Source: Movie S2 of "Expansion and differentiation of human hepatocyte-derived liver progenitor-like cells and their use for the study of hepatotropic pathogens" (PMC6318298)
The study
The authors isolate primary hepatocytes (PHCs) from normal human liver tissue, sort them to exclude CD24+ or EpCAM+ progenitor cells, and test how they behave in culture media of defined composition.

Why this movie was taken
It follows PHCs in a medium called TEM (Advanced DMEM/F12 with N2, B27, pyruvate, ascorbic acid, HGF, EGF, Y27632, CHIR99021, A8301, S1P and LPA). A companion movie shows PHCs in a comparison medium, HGM. Cells were seeded at 20,000 per cm2 on Matrigel-coated 6-well plates, and medium was changed at day 1 and day 2. Single greyscale panel, apparently transmitted light; no fluorescent marker is mentioned for this movie. Imaged on a Lionheart FX microscope from day 2 to day 8 of culture, one image every 20 min; the file has 438 frames. No clock or scale bar is visible in the frames supplied, and the scale is not stated.

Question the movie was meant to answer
How do individual human hepatocytes behave over about six days in TEM, in shape, number and survival?

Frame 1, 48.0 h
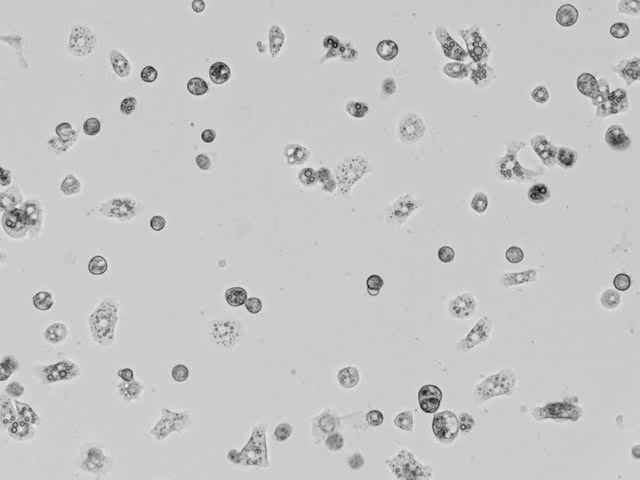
These are human hepatocytes taken out of the liver and plated sparsely on Matrigel. In the liver, hepatocytes are polarised, packed in plates and mostly quiescent, yet known to re-enter the cell cycle after injury. Isolation strips away neighbours and matrix, and in conventional culture such cells usually lose function and divide poorly. TEM pushes against this: HGF and EGF drive MET and EGFR mitogenic signalling, CHIR99021 inhibits GSK3 and so stabilises β-catenin, A8301 blocks TGF-β receptor signalling that would favour arrest, Y27632 lowers ROCK-driven contractility, and S1P and LPA act through G-protein-coupled receptors, which can activate YAP. The movie tests whether individual cells survive, change shape and multiply; sorting out CD24+ or EpCAM+ progenitors makes hepatocytes the likelier source of any growth.

At day 2 the population is uneven. Some cells have adhered and flattened into polygons or short spindles with thin margins, and a pale central area in several is probably the nucleus. Many others remain round and dark-rimmed, either not yet spread or dying; one frame cannot tell which. Dark-ringed vesicles crowd many cells, probably lipid droplets, though vacuoles are possible. Most cells sit alone or in small clusters, without an epithelial sheet, and none is clearly dividing.

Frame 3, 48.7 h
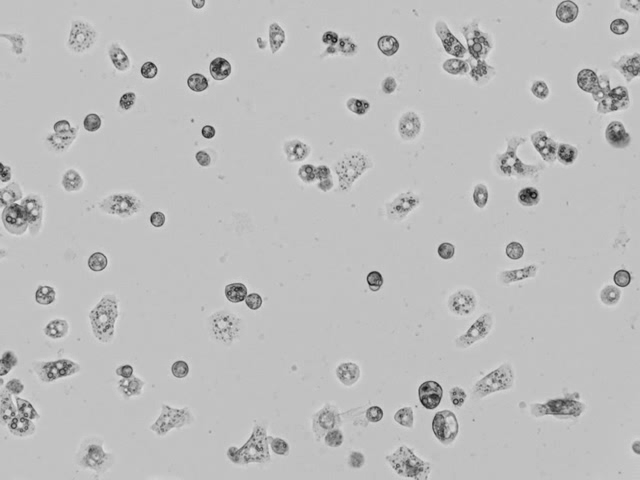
Already-attached hepatocytes keep remodelling their edges and a few change position, but the population has not grown: no cell clearly divides or lyses in these 40 minutes. A small vesicle-laden cell separates from the large rounded cell it was touching, with most of the move in the first 20 minutes. Later, a compact rounded cell shifts up against the triangular spread cell. Neighbouring cells keep their spacing, so these are individual moves; active crawling is likely for the first, but passive displacement or a tug from the spread cell could explain the second.

Several flattened cells also adjust their outlines, one narrowing from a broad disc to an oval, as expected if actin-driven protrusion and adhesion turnover continue. HGF, known to promote epithelial scattering, and ROCK inhibition probably favour this plasticity. Most round, dark-rimmed cells stay unspread, so whether they are slow to attach or dying remains open.

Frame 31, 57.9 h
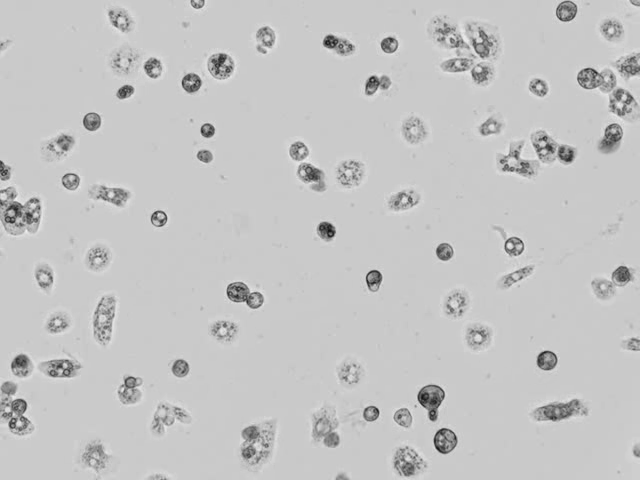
The hepatocytes are switching reversibly between spread and rounded states, still without a clear division. At least two round, dark-rimmed cells flatten into thin discs with vesicles around a pale, probably nuclear, centre, so some of the unspread cells were viable and slow to attach. The reverse also happens: a small flattened cell rounds up, and a tapered cell slowly narrows to a spindle, then becomes a dark, round cell within one 20-minute step between 56.9 and 57.2 h. It is still single at 57.9 h. That could be mitotic entry or loss of adhesion; only daughters or lysis will tell.

Another elongated cell becomes a disc by 53.3 h without detaching, probably by losing polarised protrusion, which Y27632 may favour by lowering contractility. One oval cell changes shape repeatedly as it relocates and re-spreads, suggesting active crawling. A dark round cell travels much farther, mostly from 51.6 to 54.9 h, then stalls; without a visible leading edge, loose drifting is likelier. The vesicle-laden cell that earlier left its pale, rounded neighbour does not return: by about 52 h it is pressed against the other large, darker cell and stays there, so weakly spread cells can exchange partners.

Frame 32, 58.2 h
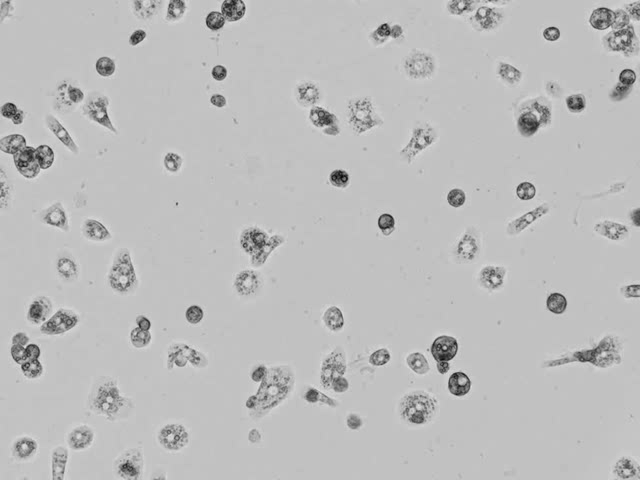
More hepatocytes have spread and become polarised, still without a clear division. The whole field has shifted and many cells differ at once, so recording was probably interrupted and the real interval may exceed 20 minutes; cells newly in view are not growth.

A touching pair of round, dark-rimmed cells has probably become a flattened, vesicle-filled cell beside a tapered one. Another round cell has flattened into an oval, again showing that some unspread cells are viable. Several symmetric discs now have angular or tapered outlines, and a long spindle cell has a broad, thin margin at one end and a narrow process at the other. This is probably front-rear polarity, with actin protrusion at the front and slow tail release, which ROCK inhibition is known to cause. One disc instead draws in to a compact oval.

Many round cells keep their relative positions through the shift, so they are held to the Matrigel, though that does not prove they are alive.

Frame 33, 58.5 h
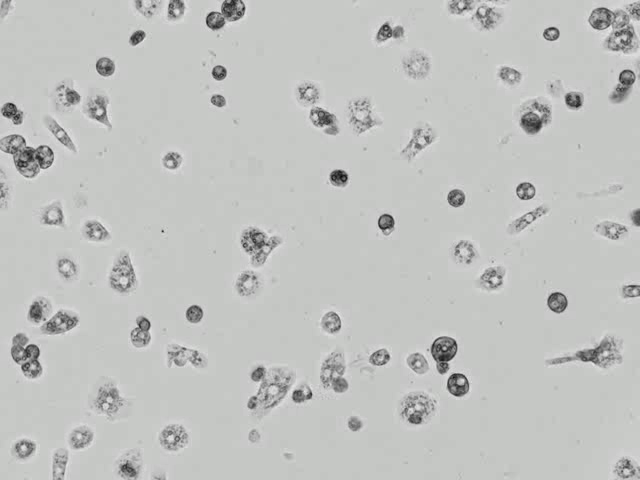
Within one 20-minute step, several hepatocytes lose polarity by retracting while most neighbours hold their place, so these are changes in individual cells. The clearest is a tapered cell beside the large, flattened one: its long tail is gone, and its dark body now sits closer to the large cell as a compact form with a second small dark lobe. Release of the rear adhesion followed by elastic or actomyosin recoil would fit this speed, since Y27632 lowers contractility without necessarily abolishing it. The two lobes are unequal, with a pale area between them, so this is not convincing division; a small attached cell or a bleb could look the same.

Elsewhere a teardrop-shaped cell becomes a rounder disc around a pale centre, and another tapered cell shortens to an oval. The opposite also occurs: one compact cell in a touching pair becomes angular, probably by protruding. Polarity therefore still seems transient, and no clear division or lysis is seen.

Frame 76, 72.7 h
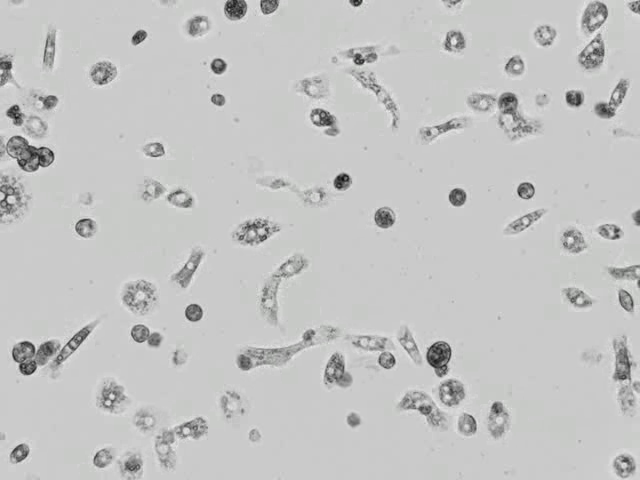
The adherent hepatocytes are shifting from discs and polygons toward elongated, motile forms, and some now hold that polarity, so my view that it was only transient needs revising. One vesicle-filled cell beside a round cluster lengthens steadily from about 63 h into a spindle, its round inclusions lining up along the axis. An irregular disc stays put until about 68 h, then stretches into a thin, curved cell by 72.7 h. The large flattened cell joins a long strap, perhaps of several cells. Sustained MET-driven Rac protrusion with weak ROCK-dependent retraction probably underlies this; shape alone cannot show loss of hepatocyte identity.

A dark round cell beside the largest round one flattens by 60.9 h and stays spread, but many others sit unchanged for 14 hours, probably arrested or dead. A two-lobed cell separates unequally by 60.9 h; its smaller part fades, suggesting a failing cell or fragment. No division is traceable, and migration explains the new neighbours.

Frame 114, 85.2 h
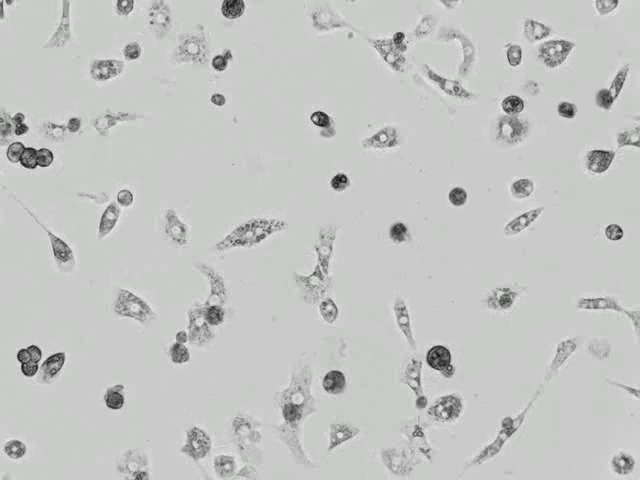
The hepatocytes now separate into a motile spread fraction and a mostly static round fraction, still with no traceable division. A large cell collapses from its strap shape by 74.7 h, then repeatedly re-extends and shifts with dark round cells attached, probably towing them. Two linked cells change shape and rotate around each other without parting, so some contact survives despite HGF's scattering effect. A vesicle-filled disc polarises only after 81 h, and a teardrop-shaped cell trails a very long tail, consistent with poor rear retraction under Y27632.

Persistence varies: the vesicle-filled spindle beside the round cluster holds its length until about 81 h, then shortens to an oval by 83.3 h. Being round is not always terminal, because one rounded cell travels up to the linked pair and becomes oval.

Survival is uneven. A spread vesicular cell turns compact and dark between 79 and 81 h, then becomes irregular and yields no daughters by 85.2 h. Together with a round cell turning ragged and dark from about 79 h, this suggests dying cells rather than mitosis, though no lysis is seen.

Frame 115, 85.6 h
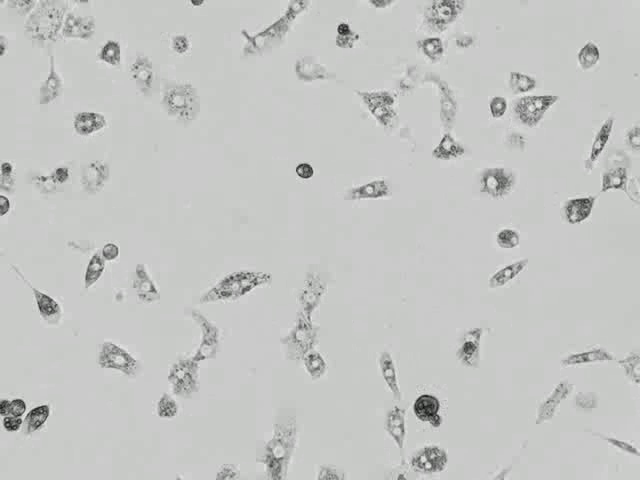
Loosely held cells have been cleared from the culture, while the spread hepatocytes remain. Most isolated dark round cells are missing from their places between spread neighbours that kept their spacing. The round cell touching the pair of linked cells and the one against the slender spindle cell are also gone, though their hosts stay. Simultaneous loss with another field shift points to washing, probably a medium change, rather than a wave of lysis; the true interval may exceed 20 minutes.

This separates firm adhesion, probably integrin-based, from weak attachment. Detached cells were probably dead or dying, though loss alone does not prove it. Some round cells remain, including the largest and part of the touching cluster, so shape does not fully predict attachment. My earlier inference that stable positions meant round cells were held firmly was too strong.

Survivors still remodel: a spindle cell contracts into a triangle beside the curved cell, and another cell becomes tapered. No division is visible, so the lower cell count reflects loss, not a change in proliferation.

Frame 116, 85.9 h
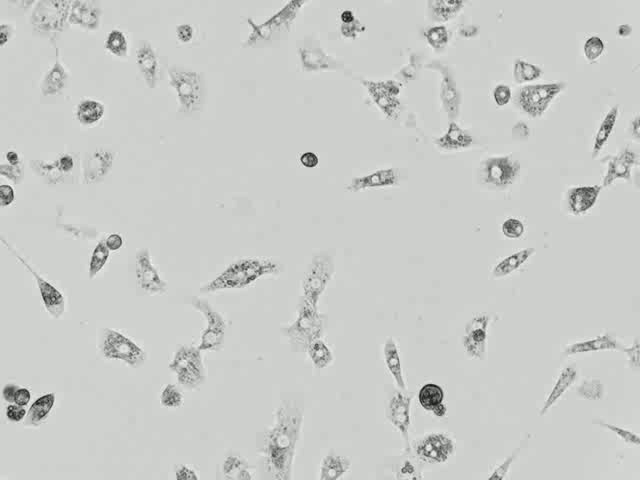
The hepatocytes left after the clearance keep remodelling, and no further wave of detachment follows. The remaining isolated round cells, the largest round cell and the touching cluster all keep their places relative to spread neighbours while the whole field shifts slightly, so this residual round fraction is more firmly held, though not necessarily alive. A small round cell newly present near the upper right edge probably drifted in, and is not evidence of growth.

Individual spread cells change in opposite directions. An oval, vesicle-filled cell on the left rounds up within this step; that could be lost adhesion or mitotic entry, and only later daughters would settle it. A strap-like cell on the right becomes a wedge with a broad end and a fine tail, probably re-establishing front-rear polarity. Near it, a squarish cell extends several arms yet stays linked to its tapered neighbour, consistent with Rac-driven protrusion outpacing weak ROCK-dependent contraction. No division or lysis is visible.

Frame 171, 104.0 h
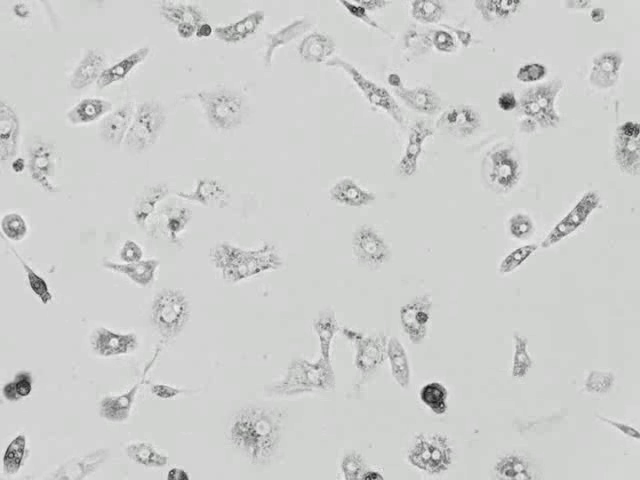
The spread hepatocytes have begun to divide, while the remaining round cells split in fate. The clearest division is near the lower edge: a flat cell rounds by 94.8 h, is two equal round cells at 95.5 h, and both have flattened by 95.8 h, the rounding, cytokinesis and re-spreading expected of mitosis. To the left of centre, a vesicle-bearing flat cell is round at 101.7 h, two at 102.7 h and flat again by 103.0 h. A cell at the left that rounds and seems to split at about 90.5 h is a probable earlier case, partly hidden by its neighbour. By contrast, a lone flat cell at the upper left gains an abutting partner around 101 h only because another cell crawls in, without rounding. The cell that rounded up at 85.9 h re-spreads as a single cell by 88.9 h, so that was not completed mitosis.

The round cell against a small tapered cell flattens between about 92 and 98 h, exposing a pale, probably nuclear centre, and another near a short spindle also slowly spreads. The isolated central round cell instead shrinks and darkens from about 92 h and disappears after 101 h, and one near a broad spread cell turns ragged and dark; both are probably dying.

Spread cells keep exchanging contacts. One moves off leaving a long tail, as weak ROCK-driven retraction predicts, while a long-tailed spindle contracts after 101 h.

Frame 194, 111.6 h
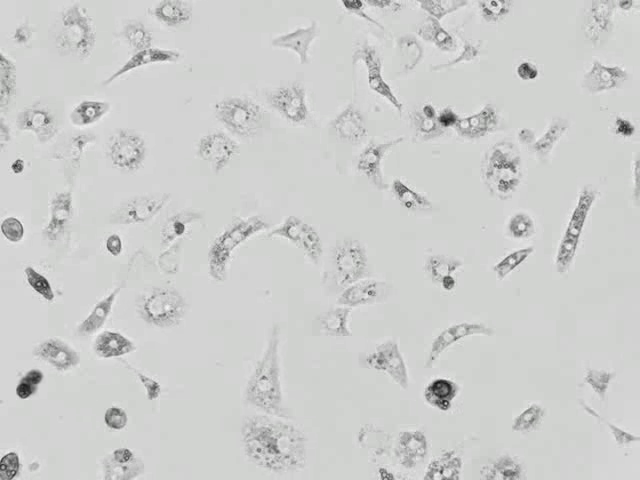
The spread hepatocytes are migrating rapidly enough to remake contacts over hours, and they continue to divide. Above the largest dark round cell, a flat cell carrying a dark body rounds at 106.0 h, is two equal cells at 106.3 h, and the daughters flatten and part by 106.7 h. The dark body, present beforehand, is passed between them, so it is not a daughter, and carrying it does not block the cell cycle.

Many new groupings need no proliferation. Three neighbouring cells in the upper left gather from separate starting places, two cells forming an arch near the centre are probably a reshaped broad cell meeting an incomer, and the abutting upper-left pair simply moves apart again, as two migrants would.

Contacts also break. A tapered cell crawls away from its small companion, which contracts back to a compact oval, so that spreading was reversible. On the right, a long cell loses its contact with a smaller spindle, swings round and lengthens, probably through renewed protrusion. Nearby, a small pale cell separates from a broad one between 104.0 and 106.7 h; an overlapped neighbour is likelier than division, as no rounding precedes it.

A host cell at the right margin leaves behind a dark clump that becomes ragged, probably dead material. Other hosts keep dark bodies attached, while several compact cells hardly move. At the lower left a flat cell rounds up between 111.0 and 111.6 h, possibly entering mitosis.

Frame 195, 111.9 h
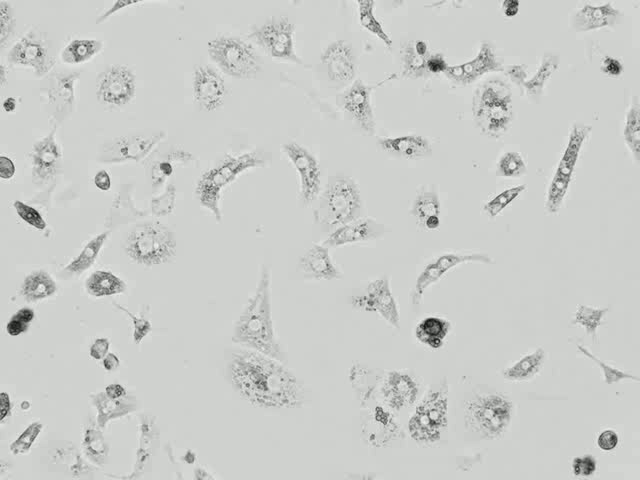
A rounded hepatocyte has divided in TEM. On the lower left, below the small long-tailed cell, the cell that was flat at 111.0 h and round at 111.6 h is replaced at the same place by two touching cells. They are similar in size and each smaller than the parent, as expected when cytokinesis splits a mitotically rounded cell. No chromosomes or cleavage furrow were captured, but a flat, attached cell that rounds within 40 minutes and is then two equal cells is hard to explain by an arriving neighbour or fragmentation. This also shows that a round form can be mitotic rather than dead.

The whole field shifts again, so the real interval may exceed 20 minutes and cells newly in view are not growth. Most round bodies stay in place, unlike at 85.6 h, probably because weakly held cells were already cleared.

The two central arch cells lose contact; one gains a fine tail and the other straightens, so that junction was transient. Nearby, an angular cell pushes out a long process toward a cluster.

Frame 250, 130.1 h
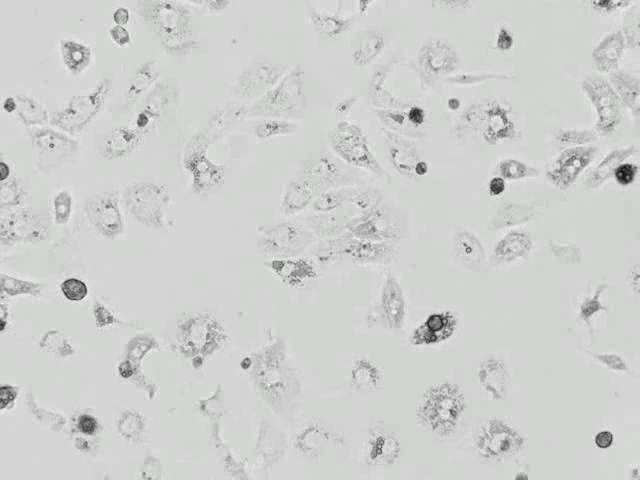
The spread hepatocytes are now dividing repeatedly and building an epithelial-like island. At least a dozen cells across the field run through the same sequence within one to two hours: a flat cell rounds, becomes two and both re-spread. The touching pair from 111.9 h flattens by 112.3 h, confirming that division. Large, vesicle-rich hepatocytes take part too: the big flat cell below the triangular one rounds by 114.2 h and splits at 114.9 h into a vesicle-loaded and a paler daughter, so vesicles are shared unequally. At the upper left, a flat cell rounds at 129.7 h and is an equal pair at 130.1 h.

Near the centre, a loose group tightens to about four cells by 117.9 h, then enlarges into a close-packed patch of roughly eight or more flat, pale cells by 130.1 h. One of its members divides in place at 115.9 h, so the island grows by division as well as by incoming cells. Neighbours stay in contact, perhaps through cadherin junctions stabilised by blocked TGF-β signalling, despite HGF's scattering influence.

Rounding does not always mean division: an oval cell at the left rounds by 114.9 h and remains single for over 15 hours, far longer than normal mitosis, suggesting arrest or failing adhesion. The largest dark round body gains a wider, vesicle-filled margin from about 121 h, either spreading late or overlying another cell.

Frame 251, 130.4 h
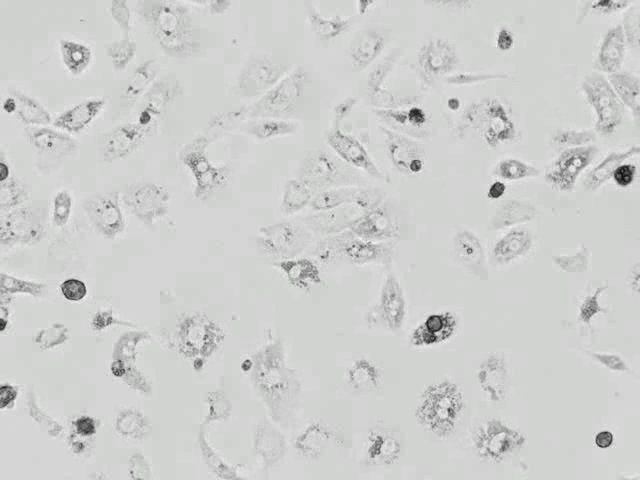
The equal-sized round pair at the upper left has re-spread, completing a division. One flat cell rounded at 129.7 h, was two dark-rimmed cells at 130.1 h, and in this single step both become thin, pale cells in line with the pair's axis, the lower one farther from its sister, with what may be a narrow process still between them. Paired, simultaneous flattening is what daughters do after cytokinesis, as cortical tension falls and adhesions reform; dying fragments would not be expected to spread.

A broad vesicular cell at the left, below this pair, narrows to a dense, compact spindle. Retraction of its margins would explain this, but so would the start of mitotic rounding.

Motile hepatocytes also remodel. The crescent-shaped cell at the lower left draws in its fine lower tip as that end broadens, while its attached dark body stays put. The central island keeps its close-packed contacts, and most round bodies hold their places, with no new clearance.

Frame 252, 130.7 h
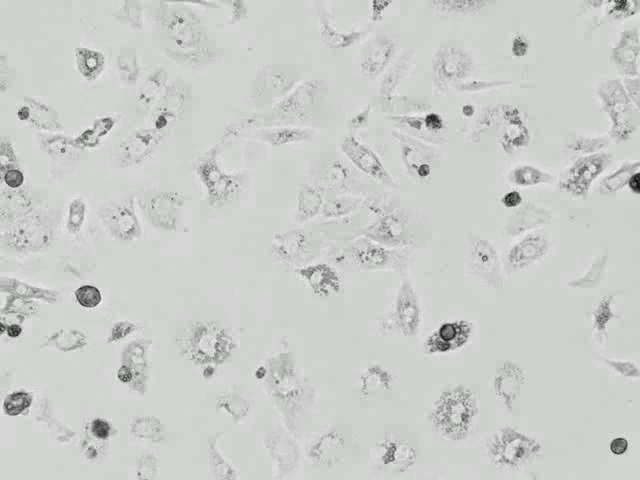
A hepatocyte at the upper left is dividing, while others retract their processes and the central island stays intact. The vesicular cell that compacted in the previous step is now a dumbbell of two dense lobes joined by a narrow waist, as a cell in cytokinesis would appear; its rounding is incomplete, so it stays elongated. The two daughters of the earlier upper-left division both persist as flat cells, more clearly separated.

On the lower left, the small long-tailed cell loses its tail and becomes a compact wedge; the crescent-shaped cell beside it draws in its hooked upper end, with the dark body still attached. Below the island, a cell that reached toward a slender neighbour has pulled back into a small oval, leaving a gap. Adhesion release followed by residual actomyosin recoil probably explains this, and it does not disturb the island's established cell–cell contacts. On the right, a thin pale cell bends into a crescent and the spiky cell loses its upper arm. The whole field has moved, so imaging was probably interrupted and the real interval may be longer. Most dark round bodies remain, unlike after the 85.6 h clearance, and no lysis is visible.

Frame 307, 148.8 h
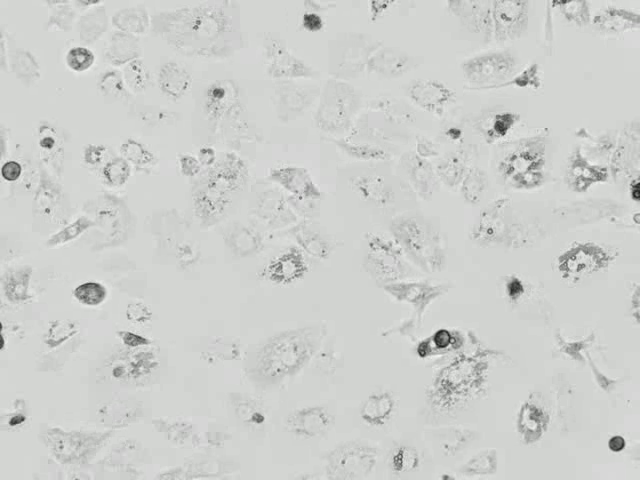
The hepatocytes keep dividing while they remodel their islands. The dumbbell-shaped cell at the upper left is two separate cells by 131.0 h, and about a dozen more flat cells across the field round, split and re-spread. At the upper left, two near neighbours round by 145.5 h and are two daughter pairs at 145.9 h; these flatten and move apart by 148.8 h. A vesicle-rich cell near the upper edge splits at about 140.6 h into a darker and a paler daughter, again sharing its vesicles unequally.

The central island opens by 133.7 h and its cells separate into smaller groups, so I was wrong to call it persistent. One of its members contracts at 133.0 h and is two by 133.7 h, so division may loosen the patch, with motile pull exceeding junction strength. By 148.8 h looser, thinner patches cover the centre and upper field, many of their cells broad and pale with vesicles gathered around the probable nucleus, through wider spreading and perhaps vesicle loss.

On the right, a tapered cell contacts one vesicle-rich neighbour, then leaves it and joins another by 142.9 h. The triangular cell at the upper left rounds and stays single for at least nine hours, arguing against normal mitosis. Several dark bodies at the lower left disappear between 136.6 and 142.9 h, probably dying cells detaching, while the largest dark round cell persists.

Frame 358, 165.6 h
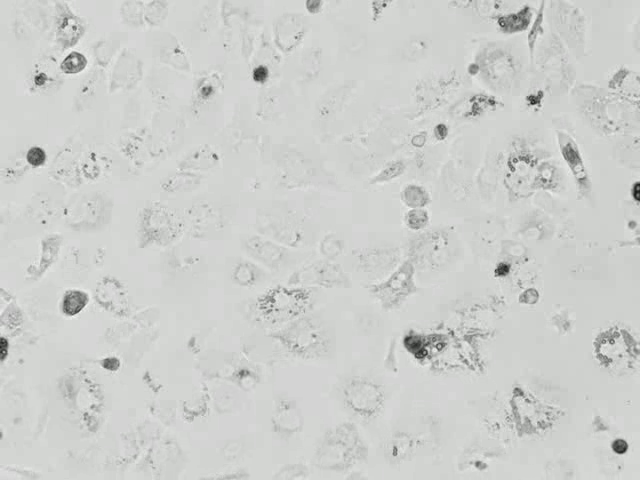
The hepatocytes are still entering the cell cycle late in culture. Near the centre, a thin, flat cell turns angular at 165.0 h, oval and dark-edged at 165.3 h, and is two touching, equal-sized round cells at 165.6 h, so both rounding and division fall within about an hour. At the upper left, another flat cell rounds at 159.7 h, is an equal pair at 160.0 h and has re-spread by 160.4 h. Several more cells do the same. One vesicle-rich cell left of centre stays rounded for over an hour before splitting at about 153.8 h. By contrast, the rounded, formerly triangular cell at the upper left is still single after roughly 17 more hours, strengthening the case against mitosis there.

On the right, a cell with two pale, probably nuclear, bodies turns from irregular to triangular by 154.4 h and to a spindle by 162.7 h. Binucleation is common in human hepatocytes, but vacuoles are possible. The dark round body on the broad vesicle-filled cell loses its outline between 157.4 and 161 h, through late spreading or breakdown. Broad, thin cells now occupy more of the gaps, through continued spreading plus division.

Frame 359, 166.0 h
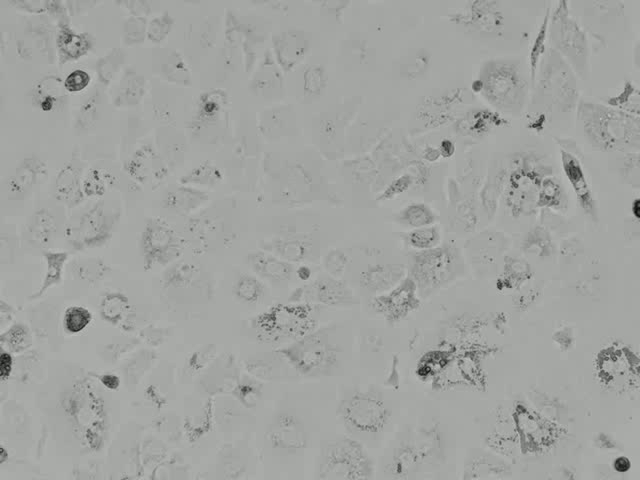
The two touching round hepatocytes near the centre are re-spreading together, completing the division that began when one flat cell rounded about an hour earlier. Both have changed from smooth spheres into broader, flatter cells with granules around a pale, probably nuclear, area, while staying side by side. Falling cortical tension and renewed adhesion after cytokinesis would produce this; dying fragments would not be expected to flatten in step.

Loosely attached material has been cleared again. A dark round body at the left, another in the upper field and the small oval cell at the right are missing, while spread neighbours keep their spacing. A dark clump beside a flat cell has also shrunk, and its host remains. With the whole field shifted, a medium change and a longer true interval are likely, so this shows weak adhesion, not sudden lysis. The formerly triangular cell stays attached, rounded and single. Altered illumination makes thin cell edges easier to see, so their greater number here is not evidence of growth.

